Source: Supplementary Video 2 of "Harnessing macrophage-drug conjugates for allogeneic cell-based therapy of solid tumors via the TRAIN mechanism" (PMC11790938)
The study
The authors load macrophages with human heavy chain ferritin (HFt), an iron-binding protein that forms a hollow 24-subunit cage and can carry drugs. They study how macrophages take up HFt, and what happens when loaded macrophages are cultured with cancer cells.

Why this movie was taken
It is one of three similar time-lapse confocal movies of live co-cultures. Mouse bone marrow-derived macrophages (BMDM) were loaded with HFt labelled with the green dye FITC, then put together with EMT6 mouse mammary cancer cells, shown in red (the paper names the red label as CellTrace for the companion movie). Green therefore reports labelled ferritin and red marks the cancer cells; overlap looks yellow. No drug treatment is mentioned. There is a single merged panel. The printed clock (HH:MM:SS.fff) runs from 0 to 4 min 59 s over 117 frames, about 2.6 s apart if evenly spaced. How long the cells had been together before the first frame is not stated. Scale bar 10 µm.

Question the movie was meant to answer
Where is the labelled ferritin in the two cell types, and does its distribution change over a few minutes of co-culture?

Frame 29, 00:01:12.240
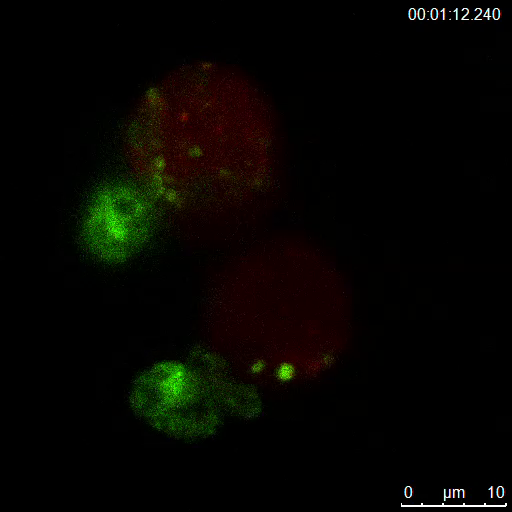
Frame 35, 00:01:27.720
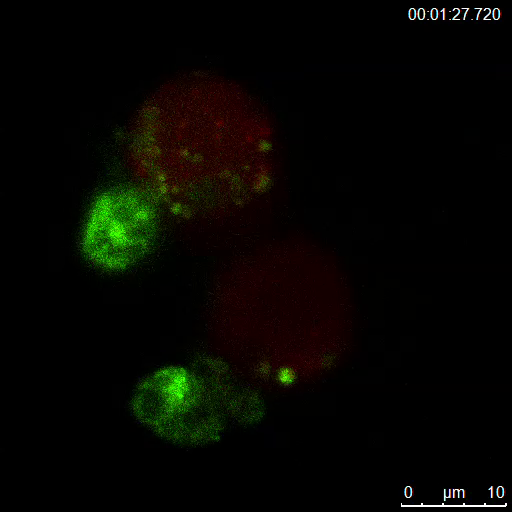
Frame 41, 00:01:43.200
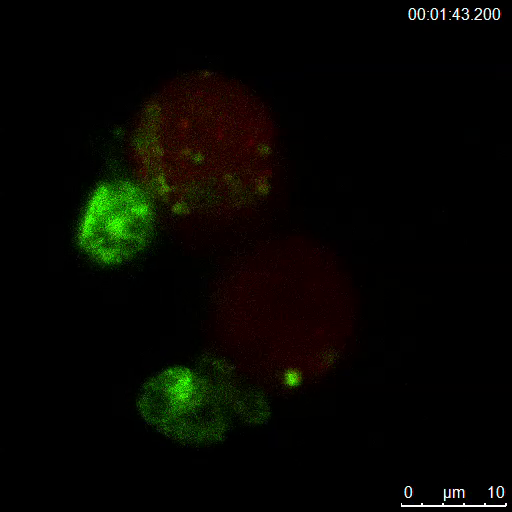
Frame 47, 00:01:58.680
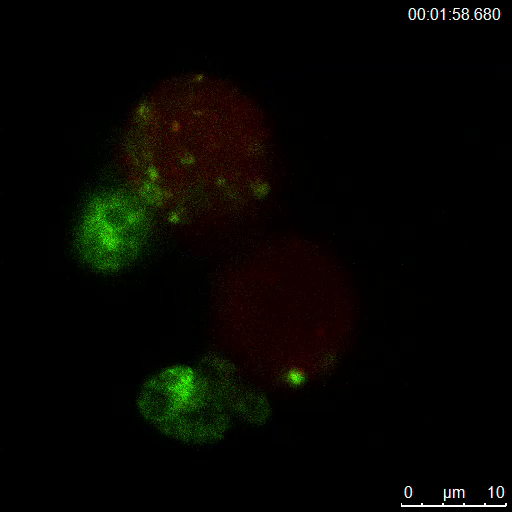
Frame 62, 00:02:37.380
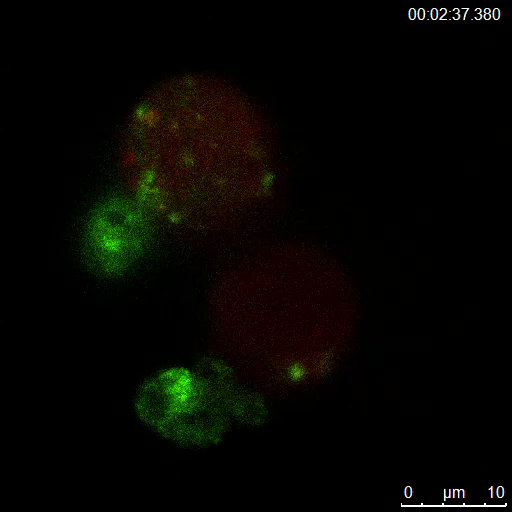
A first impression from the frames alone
Diffuse ferritin-channel signal fills one cancer cell within minutes while its own label stays steady. Seen: the interior is almost free of diffuse ferritin-channel signal at the start. A haze is detectable by about 1:12, covers the section by about 3:16 and is strongest near 4:39. It keeps rising while the cell and its macrophage tilt one way and back, which a change of section alone would not produce. Known: endocytosed ferritin is normally confined to endosomes and lysosomes, so a smooth interior signal is unexpected. Inference: labelled ferritin or freed dye may be reaching the cytosol, either newly transferred or leaking from endosomes already loaded. Autofluorescence, dye conversion under illumination or loss of membrane integrity could also give it.

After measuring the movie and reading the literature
Green haze in cancer cells, possibly imaging-induced
In all three cancer cells that could be followed from the start beside ferritin-loaded macrophages, a smooth green glow builds up through the cell within minutes; the movies cannot settle its source, but a by-product of repeated laser scanning is somewhat more likely than ferritin leaking into the cell.

First, what could not be tested: no movie shows cancer cells without loaded macrophages, without the red tracer or at another laser dose. The cause below is therefore inferred.

What is seen is solid. The upper cancer cell's interior rises from 1 to 29 grey levels of smooth green by 4:39, with its red label at 35-39 and background near zero. It is not one cell's peculiarity: the lower cell rises to 7, its start hidden by black clipping, and the cell in Video 1, an independent field, goes from 0.2 to 63 in 15 minutes. That is 3 of 3 cells in two fields. Video 3, apparently the same two cells later, starts hazy.

Is it ferritin in the cytosol? Visible spots hold or grow in 2 of 3 cells while haze rises by far more than their total signal; in the third, the lower cell, spots fall from 36k to 15k as haze gains about 131k. Leakage with strong brightening of fluorescein outside acidic vesicles could explain that cell, and less easily the others. Direction is also mixed: the upper cell gains more on the side away from its macrophage, the lower cell slightly more on the near side, and near sectors lead in both, where blur and clipping bias them. The haze comes to follow the red label well in the upper cell (r=0.70) and moderately in the lower (0.44).

I favour a signal generated by scanning, at about 55%: light-induced autofluorescence or a green product of the red tracer. Red dyes are known to yield bluer products under ordinary imaging, but those excited at 488 nm can be very dim, red hardly falls here, red-only patches in Video 3 are poor in green, and Video 1's rim leads its centre and brightens abruptly near 8 minutes, close to a clock irregularity. In the paper's sparse imaging one cell keeps a green spot for eight minutes without haze, and ferritin is still in spots at 24 hours; one imaging-cytometry cell looks smoother. Endosomal leakage stands at about 33%.

The paper does not discuss the haze in the passages found. Fig. 5b shows it as transfer, and Supp. Fig. 10i plots mean FITC over time without separating it from spots; whether haze contributes there is untested, as those are other cells. The useful result is that caution. It does not touch the transferred spots or the flow cytometry. The decisive test is tracer-labelled EMT6 cells alone, scanned at the same dose.

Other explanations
(1) FITC-HFt or freed FITC escaping from endosomes, spontaneously or through light damage: about 33%. For: lower-cell spot signal falls 36k -> 15k and its main spot from about 190 to 80 as haze rises; FITC brightens on leaving acidic vesicles (established knowledge), so a 5-6 fold gain over the loss is possible there; rim leads centre and there is a burst in Video 1. Against: spots do not fall in the other 2 of 3 cells and haze exceeds them 10-fold or more; spot fading may also be bleaching or section change. (2) Direct macrophage-to-cytosol flow: about 5%. For: near sectors reach half-maximum first in 2 of 2 cells. Against: gain is higher on the far side in 1 of 2; clipping and macrophage blur bias near sectors early. (3) Focus or section change: about 3%; red steady, rise continues through tilts. (4) Detector offset, gain or display drift: about 2%; background near 0.1 and unequal rises, although clipping hides small offsets. A gain change or splice is not excluded for the Video 1 burst alone. (5) Plasma-membrane failure: about 2%; no green medium, red retained.

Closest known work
Nearest opened: PMC8246296 (passages): blue-conversion of every dye family tested, including red dyes giving 500-549 nm signal under 488 nm, with false colocalisation in live and fixed cells. Same kind of artefact; CellTrace not seen in the passages read, and conversion there accompanies bleaching, which is small here. PMC11543600 (passages opened): photoblueing within ten confocal frames, but 488-excited products 20-100 times dimmer, which counts against a bright green product. PMC4814926 (passages opened): cyanine dyes to green by two-photon light; different excitation. PMC6092379 (not opened, abstract): stress raises green autofluorescence in E. coli. PMC7793540, PMC4685267 (not opened): light-induced endosomal escape, the main rival. Source PMC11790938 (opened): vesicular transfer only. Left as new: only that diffuse green rises in 3 of 3 followed cells and is not separated from vesicular signal in the paper.

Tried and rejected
Scripts in checks returned nothing; replaced by checks. Focus change, offset drift and whole-frame gain change tested and judged unlikely. 'Only one cell' rejected. My first version said spots do not lose signal, from the upper cell alone; the lower cell contradicts it, so the claim was narrowed and the leak rival raised. The upper/lower rate ratio (1.5-2.6) is compatible with the red ratio (1.7) but, with unknown offsets and model-dependent censored values, does not prove proportionality. The Video 1 clock crop missed the clock; a splice near frame 600 is only suspected; its frames partly repeat in pairs.

